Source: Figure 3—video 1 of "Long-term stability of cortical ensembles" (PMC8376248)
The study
The authors use two-photon calcium imaging in awake, head-fixed mice on a treadmill to follow layer 2/3 pyramidal neurons of visual cortex over weeks. They ask whether ensembles (groups of neurons that fire together) are kept or change between sessions.

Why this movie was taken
It compares spontaneous activity (static blue screen, no visual stimulus) in one field on day 1 (left) and day 46 (right). Pyramidal neurons express GCaMP6s or GCaMP6f (which one is not stated here), brighter when calcium rises. In the study, three planes 5 µm apart are merged by maximum projection, one frame per 81 ms. Circles are drawn by the authors on neurons their analysis assigned to ensembles; red and green are two different ensembles. Below, each trace is the summed calcium signal of the ensemble of that colour (arbitrary units) over 0–120 s, with a vertical black bar marking time. Raw video, played 5x faster. Scale bar 50 µm.

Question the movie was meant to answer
How do the circled neurons, and the summed signal of each ensemble, behave during spontaneous activity on each of the two days?

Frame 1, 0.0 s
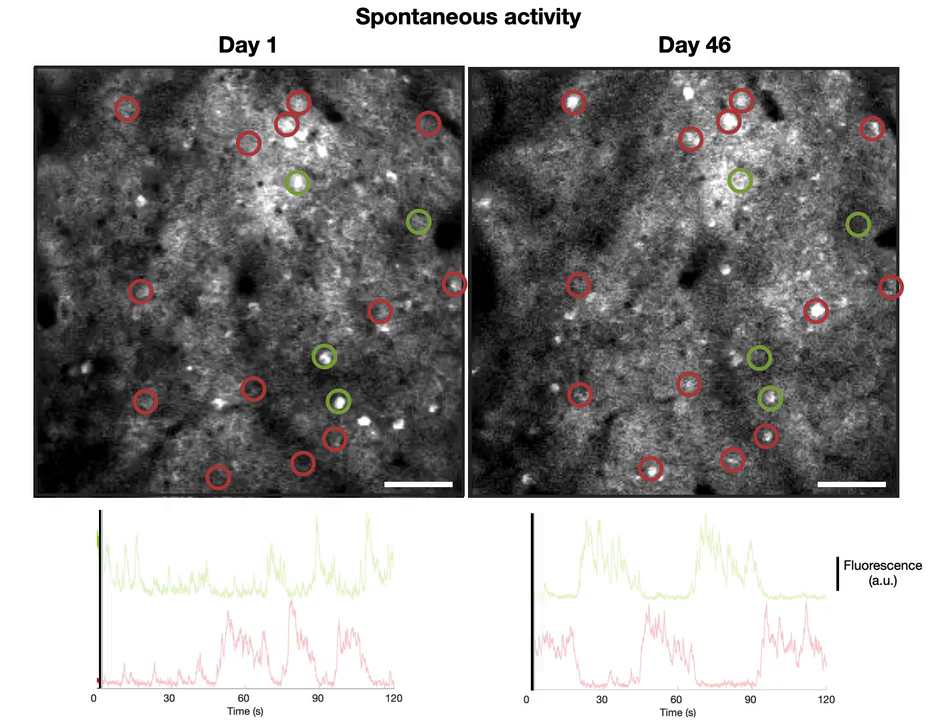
In layer 2/3 of this awake mouse's visual cortex, pyramidal neurons excite one another through recurrent synapses while local inhibitory neurons, not labelled here, restrain them. Spikes open voltage-gated calcium channels, and GCaMP brightens as calcium binds. Its signal outlasts the spikes by hundreds of milliseconds or more, so it reports bouts of firing rather than single spikes. The diffuse glow is neuropil, mainly dendrites and axons, and the dark gaps are probably blood vessels.

With only a static screen in view, any coactivity reflects ongoing cortical dynamics, probably also shaped by arousal and running. The experiment asks whether the same neurons still fire together 46 days later. The authors mark thirteen neurons of one ensemble and four of another, intermingled across the field in matching positions on both days.

The two sessions open in opposite states. On day 1, three of the four-cell ensemble's neurons are bright, while most of the thirteen are dim and their summed signal is near baseline. On day 46, several of the thirteen are bright and their sum is raised, whereas the four-cell sum is low, although one member still glows. The pre-drawn traces suggest turn-taking ahead, more clearly on day 46. Brightness in one frame could also reflect resting fluorescence or expression, so changes over time must show which cells are active.

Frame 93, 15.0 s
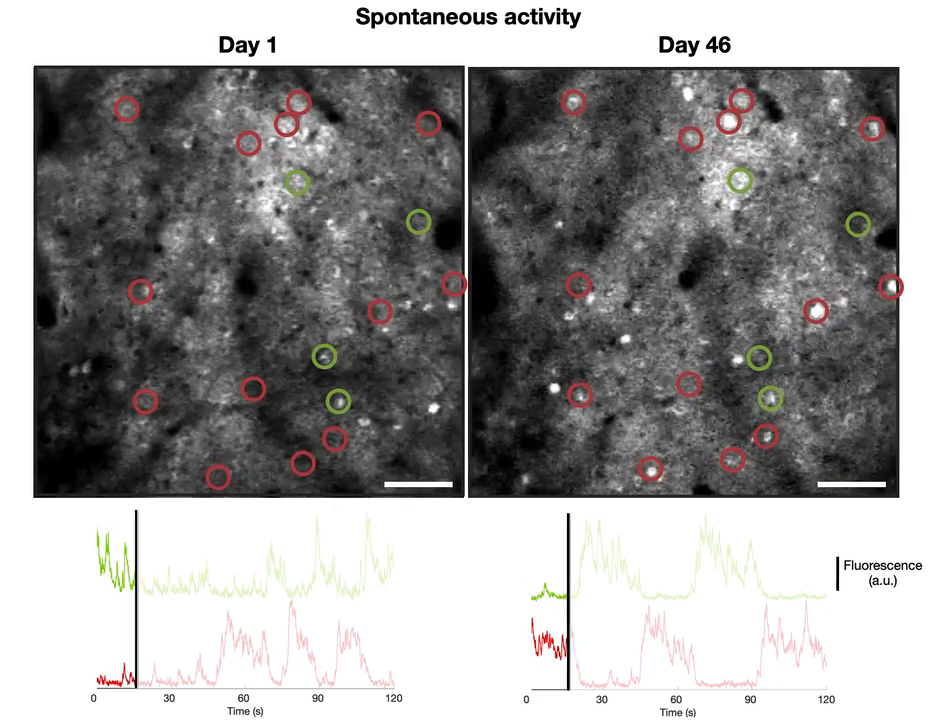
On day 1 the four-cell ensemble fires in separate bouts rather than holding a steady state. Its summed signal falls and rebounds several times, and by 15 s the three members that were bright at the start have faded, so their early glow was mostly calcium from recent spiking. The thirteen-cell ensemble stays near baseline apart from a small bump near 11 s. At about 13 s one upper member brightens clearly and a few others only faintly, so activity in one member need not recruit the rest strongly. The images run about 2 s behind the traces, partly because the first frame is held, so cell and sum times must be compared with that offset.

On day 46 the thirteen-cell ensemble remains active, but its members do not fire in lockstep: two stay bright, the upper-left and lowest cells each fade and recover, and the one at the field's edge brightens. Recurrent excitation or a shared arousal drive could sustain this. One four-cell member brightens transiently at about 7.5–10 s, matching a small bump that its sum shows about 2 s earlier. Another glows steadily while that sum is flat, so its brightness is probably resting fluorescence. Uncircled neurons also flash, so activity is not confined to these two groups.

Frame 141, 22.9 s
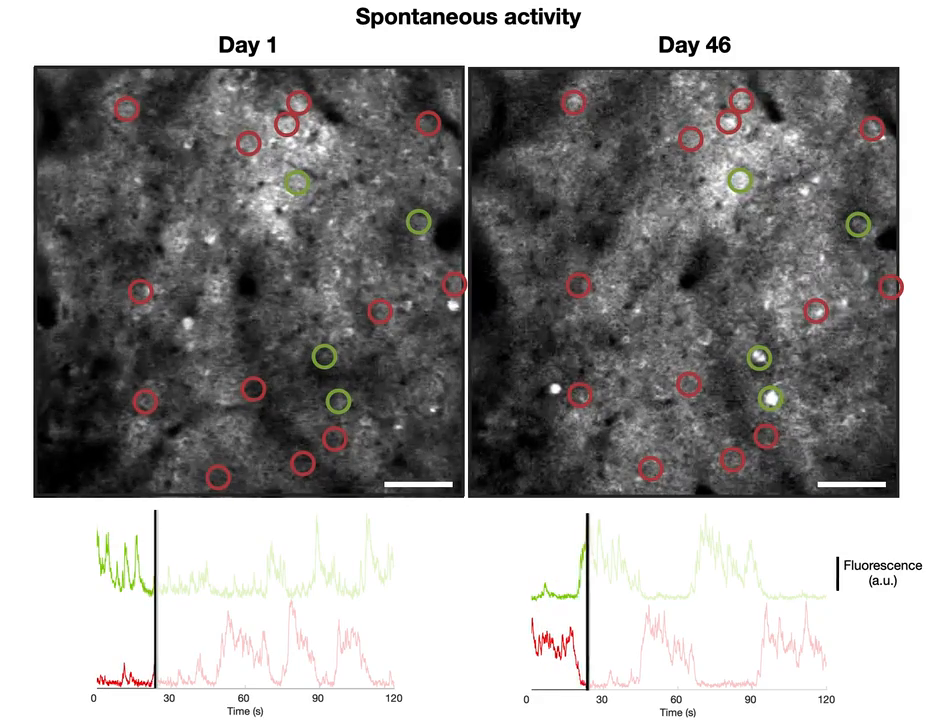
On day 46 activity passes from one ensemble to the other. The thirteen-cell ensemble makes a last push at about 18-19 s, when its upper-left and lowest members re-brighten alongside the upper pair. Its members then dim, and by 22.9 s its sum is near baseline. The four-cell sum starts climbing at about 20-21 s, while the other is still falling: the member with the steady glow brightens further and its neighbour switches on, with the other two little changed. That steady glow was therefore a baseline from which this cell can fire.

Opposite changes in intermingled cells, beside an uncircled neuron that stays bright, argue against a focus shift or uniform arousal change. Adaptation in the first group, releasing the second from shared inhibition, could produce this handover; the movie cannot show it. GCaMP's slow decay may exaggerate the overlap.

On day 1 the four-cell ensemble fires one more bout, with its lower pair lit until about 19 s, then goes quiet. The thirteen-cell ensemble stays low, with only a small rise at the end, so silence in one does not promptly start the other.

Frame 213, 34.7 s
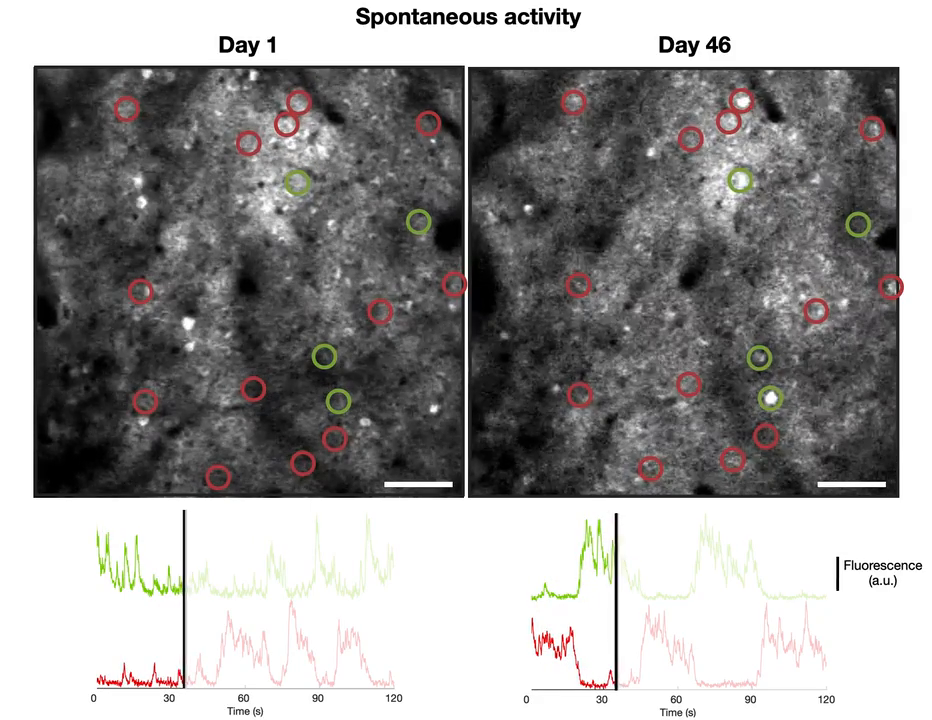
On day 46 the four-cell ensemble now holds the active state, and its recruitment widens before thinning out. By 24.9 s the member beside the vessel at the field's edge has joined the lower pair, so at least three of the four are active together. The sum swings through peaks near 24 and 29 s. The late joiner fades first, then the upper cell of the pair from about 32.7 s, while its neighbour stays bright. Membership therefore means firing in the same epoch, with each cell keeping its own timing.

Two uncircled neurons light up by 24.9 s and dim on a similar schedule, so a shared drive or recurrent input probably reaches beyond the marked cells. The thirteen-cell sum stays near baseline until a small rise at about 32–33 s, and one upper-pair member is bright at 34.7 s: a single cell, not a handover.

On day 1 both ensembles stay mostly quiet, with brief small rises, yet several uncircled neurons flash. The circuit is still active, only through other cells.

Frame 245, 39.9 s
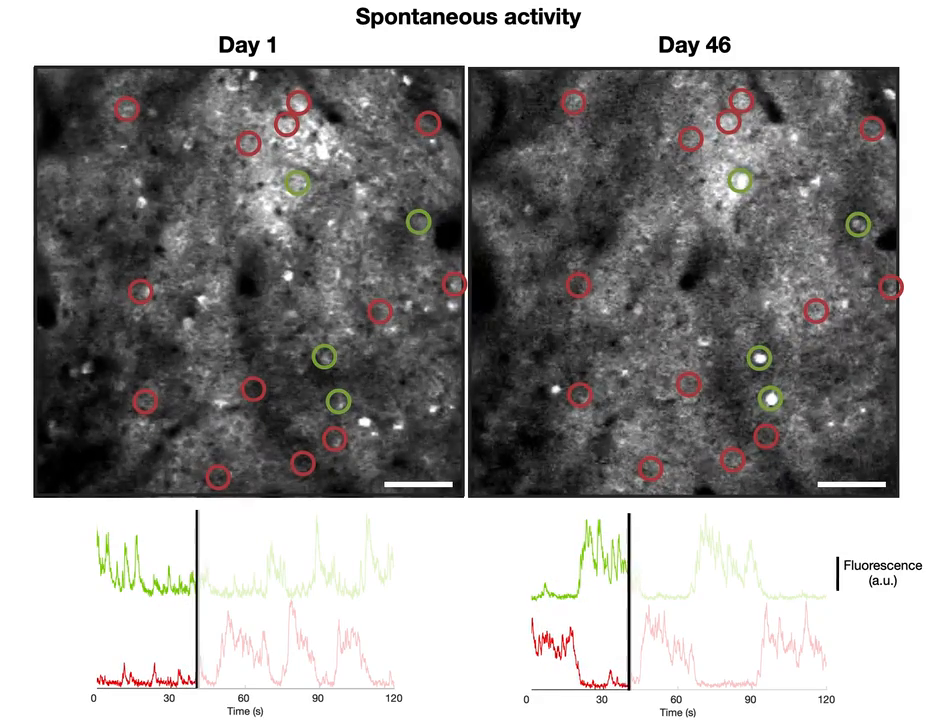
On day 46 the four-cell ensemble renews its active state. The upper cell of the lower pair, which had been fading, is bright again by 35.5 s and stays so beside its persistently bright neighbour, while the sum keeps swinging well above baseline. The earlier thinning was therefore a pause in one cell, not the end of the epoch. Repeated bursts separated by partial calcium decay could produce these swings, with recurrent or shared input keeping the pair engaged, though the movie cannot separate these. The bright upper-pair member of the thirteen-cell ensemble is joined at about 35 s by a brief flash of the left-hand member and weaker rises in one or two others, and all fade within about two seconds while the sum stays low. A few members can therefore fire together during the other group's epoch without taking over.

On day 1 the left-hand and edge members of the thirteen-cell ensemble brighten together at 35.5 s, then dim within one to two seconds, so even brief coactivity does not ignite the group. Meanwhile one bright uncircled neuron fades as others light up, some within the dense upper neuropil. Activity turns over among other cells while both marked ensembles remain largely quiet.

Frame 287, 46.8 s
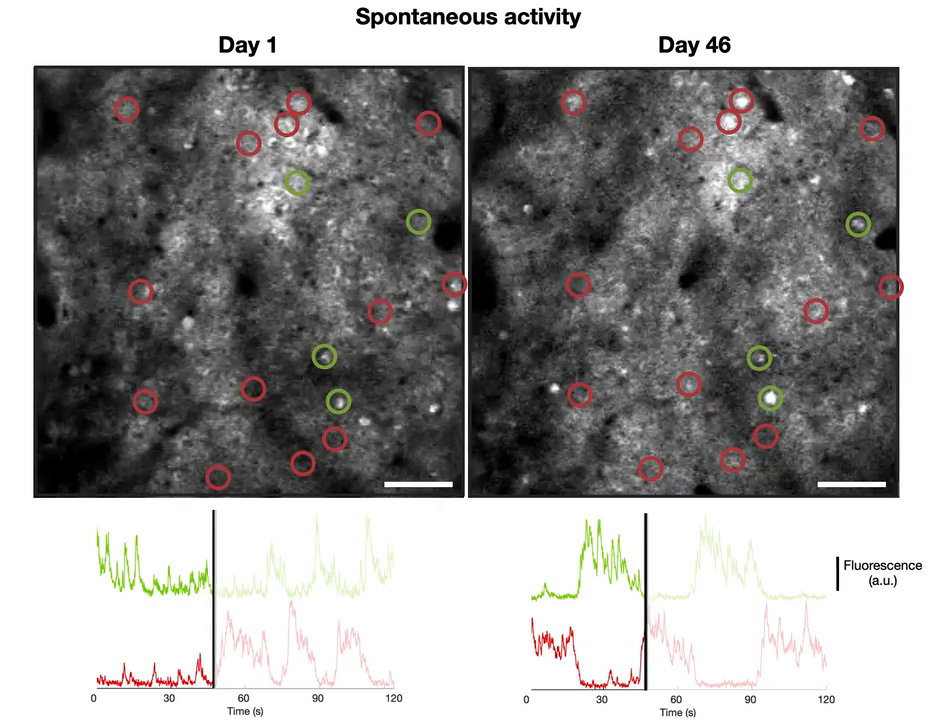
On day 46 the active state passes back to the thirteen-cell ensemble, so the handover is reversible. The four-cell group weakens unevenly: its member in the dense upper neuropil dims by about 43 s and the upper cell of the lower pair over about 43-46 s, while the vessel-side member flares once more at about 45 s as the sum steps down. The thirteen-cell upper pair lights at about 43 s, a brief attempt that follows a small bump in the sum, then eases. The sum rises steeply from about 45 s, and by 46.8 s the pair is bright again and the upper-left member is brightening, while one four-cell neuron still glows strongly. Waning activity in one group may release the other from shared inhibition, but a changing external drive would also fit.

On day 1 the thirteen-cell ensemble makes its largest rise so far at about 42 s. Its upper pair brightens, then the edge member peaks near 44 s, but the sum falls back, so partial recruitment still fails to sustain itself. The four-cell lower pair brightens weakly one after the other near the end, and its sum is slightly raised at the same time as the other's, showing no clean turn-taking yet.

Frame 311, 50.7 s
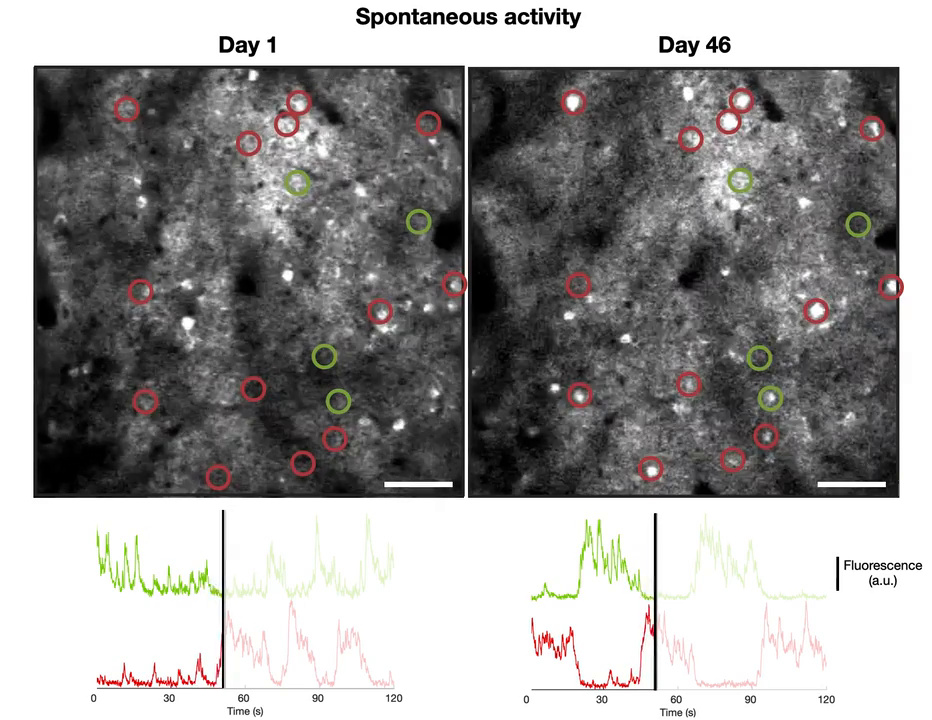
On day 46 the thirteen-cell ensemble builds a broad active state by recruiting cells in sequence. The upper-left and lower-left members join the bright upper pair by 47.4 s, a right-hand member and the lowest one by 48.1 s, and the edge member is clearly bright by 50.7 s. Staggered recruitment fits recurrent excitation spreading through the group, though cells with different thresholds under a common rising drive would look similar. The sum peaks near 48-49 s, then eases. The last bright four-cell neuron dims over about two seconds, partly reflecting GCaMP decay, completing the handover.

On day 1 the four-cell lower pair fades by about 48 s and stays quiet. The thirteen-cell sum then rises steeply at about 50 s, as its right-hand member, the upper cell of the pair and the edge member brighten. Many uncircled neurons are bright too, so probably a wider network event, although compression may sharpen the apparent onset, since uncircled cells jump simultaneously in both recordings.

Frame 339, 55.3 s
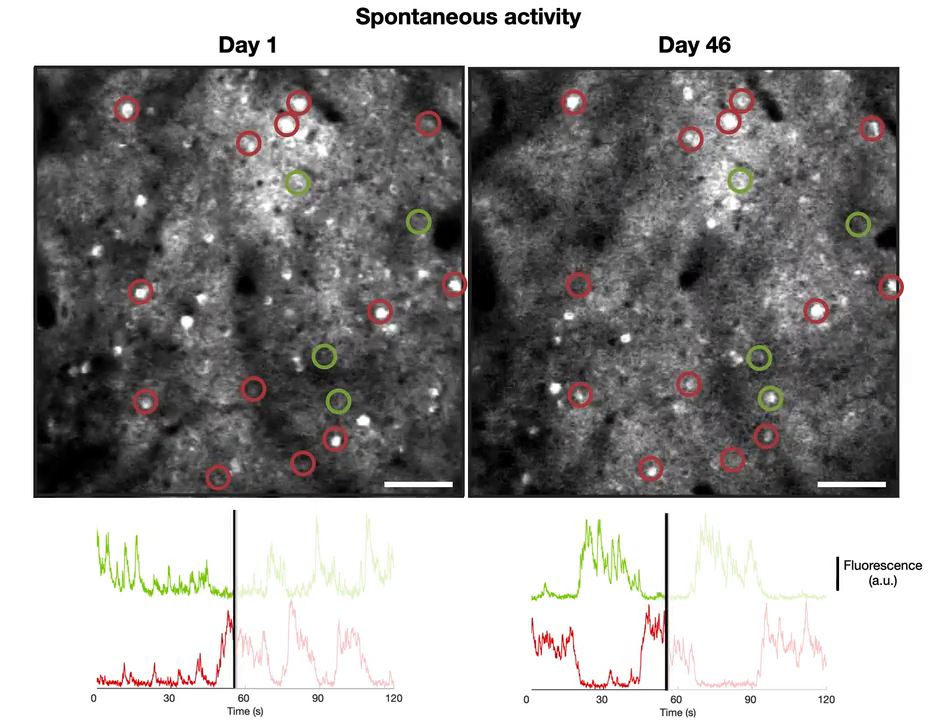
On day 1 the thirteen-cell ensemble now sustains a broad active state instead of collapsing as in its earlier attempts. The upper pair and right-hand member brighten strongly, the member just below the four-cell pair switches on by about 52 s, and the left-hand and upper-left members follow by 54-55 s, with a weaker rise in the lower-left one, as the edge cell glows. The sum climbs in steps to a peak near 53 s, then eases. The central member stays dim and the lowest only flickers weakly, so recruitment is partial. Several uncircled neurons are bright too, so recurrent excitation within the group or a wider shared drive could explain this. The four-cell sum stays at baseline, so this state did not require a preceding burst there.

On day 46 the same ensemble keeps its sum high by fluctuating: the upper-left, right-hand and lowest members and the lower cell of the upper pair persist, while the pair's upper cell fades by about 53 s and the lower-left one weakens only slightly. The left-hand member, active on day 1, flashed only briefly at the start of this epoch and is dim now, showing overlapping but unequal participation. One four-cell neuron still glows beneath a flat sum, again suggesting resting fluorescence.

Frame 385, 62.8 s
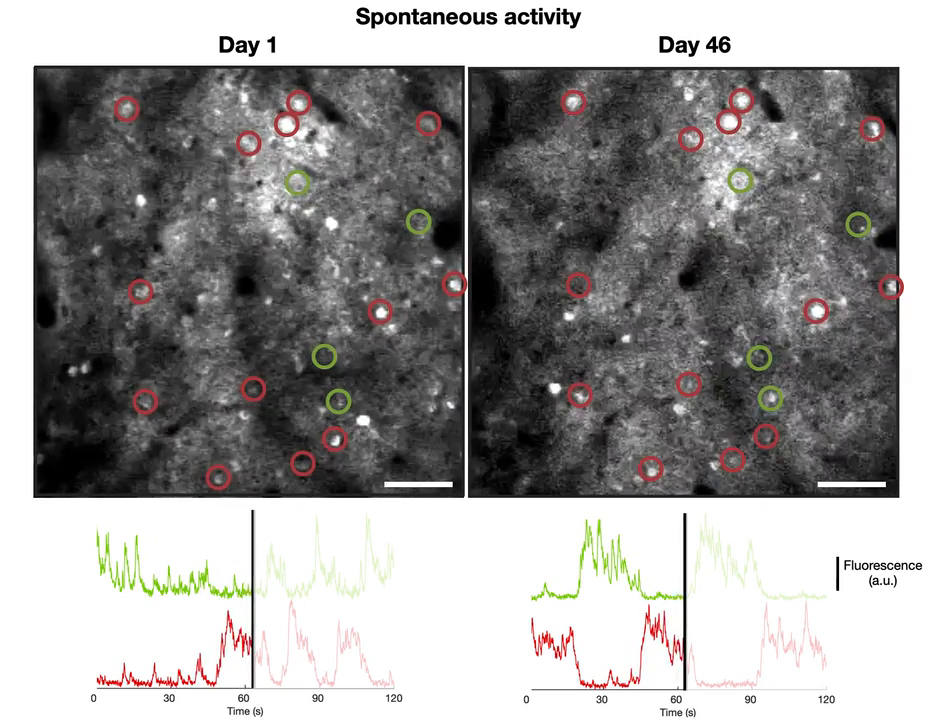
On both days the thirteen-cell ensemble stays active but at lower intensity, held up by a smaller set of persistent members. On day 1 the upper-left and left-hand neurons dim by about 59 s, while the lower cell of the upper pair, the right-hand and edge members and the cell below the four-cell pair remain bright. The sum drops from its peak, then fluctuates at an intermediate level. On day 46 the upper-left cell has faded by about 60 s, but the right-hand member and lower cell of the upper pair persist, and the lowest cell dims and recovers.

The same two neurons thus help anchor the state in both sessions. Repeated firing probably keeps them bright, while adaptation or weakening drive may silence others. The four-cell sum makes only a small rise near 56 s on day 1 and stays flat on day 46, so partial decline of one group does not immediately release the other. New uncircled neurons flash on both days, showing that activity still turns over outside these groups.

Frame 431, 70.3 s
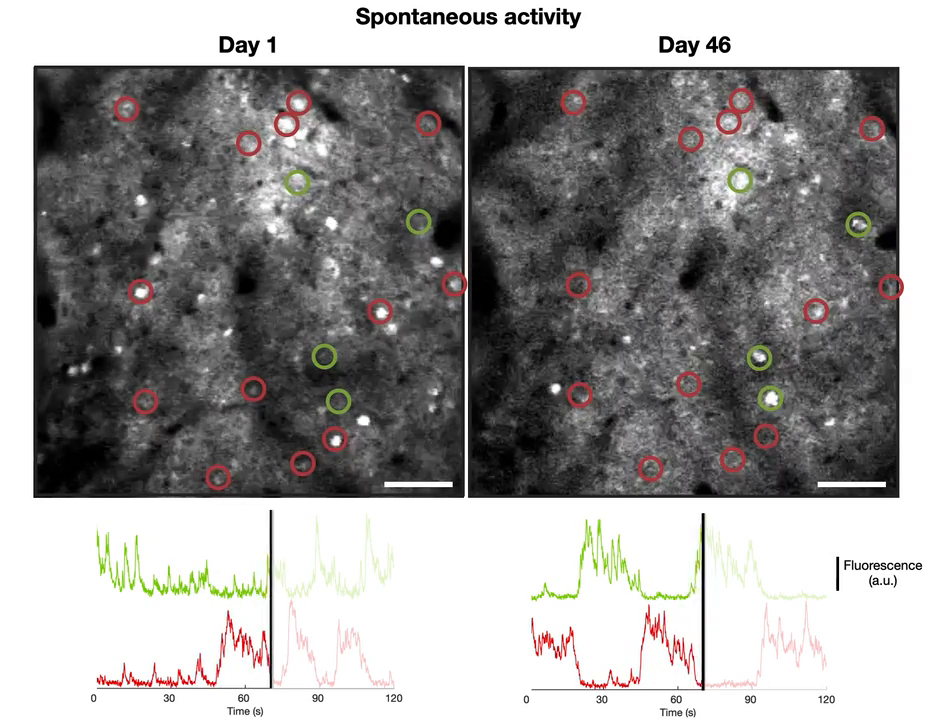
On day 46 the active state passes back to the four-cell ensemble, the third clear handover in this session, and again the groups overlap. The lower cell of the four-cell pair brightens first, at about 66-68 s, while the thirteen-cell ensemble's right-hand member is still bright. The thirteen-cell sum makes a last brief rise near 65-66 s, then collapses to baseline. By 70.3 s the right-hand and edge members have dimmed, and all four cells of the other ensemble are brighter as its sum climbs steeply. One cell leading the rest fits recurrent recruitment, and release from shared inhibition could permit it, but a changing common drive remains possible. An uncircled neuron to the left stays bright throughout, arguing against a focus shift.

On day 1 the thirteen-cell sum dips, rebounds near 68 s as the left-hand member re-brightens, then drops. The four-cell sum jumps at about 70 s, though its lower pair still looks dim and several thirteen-cell members remain bright. This points to turn-taking: the images trail the traces by about 2 s, so the cells on view still belong to the thirteen-cell epoch, and their glow does not show that both groups are active together.

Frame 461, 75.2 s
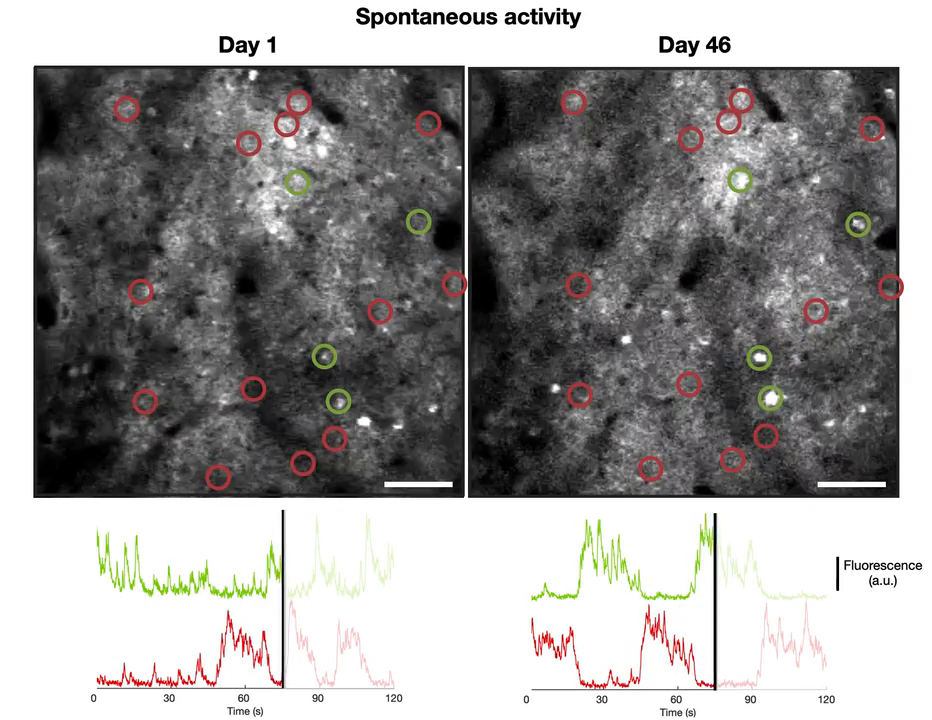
On day 1 activity now passes from the thirteen-cell ensemble to the four-cell ensemble, the first clear handover in this session. The right-hand and left-hand cells, the upper pair and the cell below the four-cell pair all dim over about 71-73 s, while the sum, which runs about 2 s ahead of the images, has already reached baseline. The four-cell lower pair lights together from about 71 s and is brightest near 73 s, then weakens as its sum falls, while the other two members change little. The cells themselves therefore swap within about two seconds, with brief overlap partly from GCaMP decay. Several uncircled neurons fade alongside the thirteen-cell group, but one beside the lower pair stays bright, so the switch reaches beyond the marked cells without silencing the field. Release from shared inhibition or a changing input could both explain this.

On day 46 the four-cell ensemble stays strongly active: its lower pair remains bright, the vessel-side member brightens again near 73-74 s, and the thirteen-cell sum stays at baseline. The same pair thus leads the ensemble on both days, but its bout is weaker and shorter on day 1.

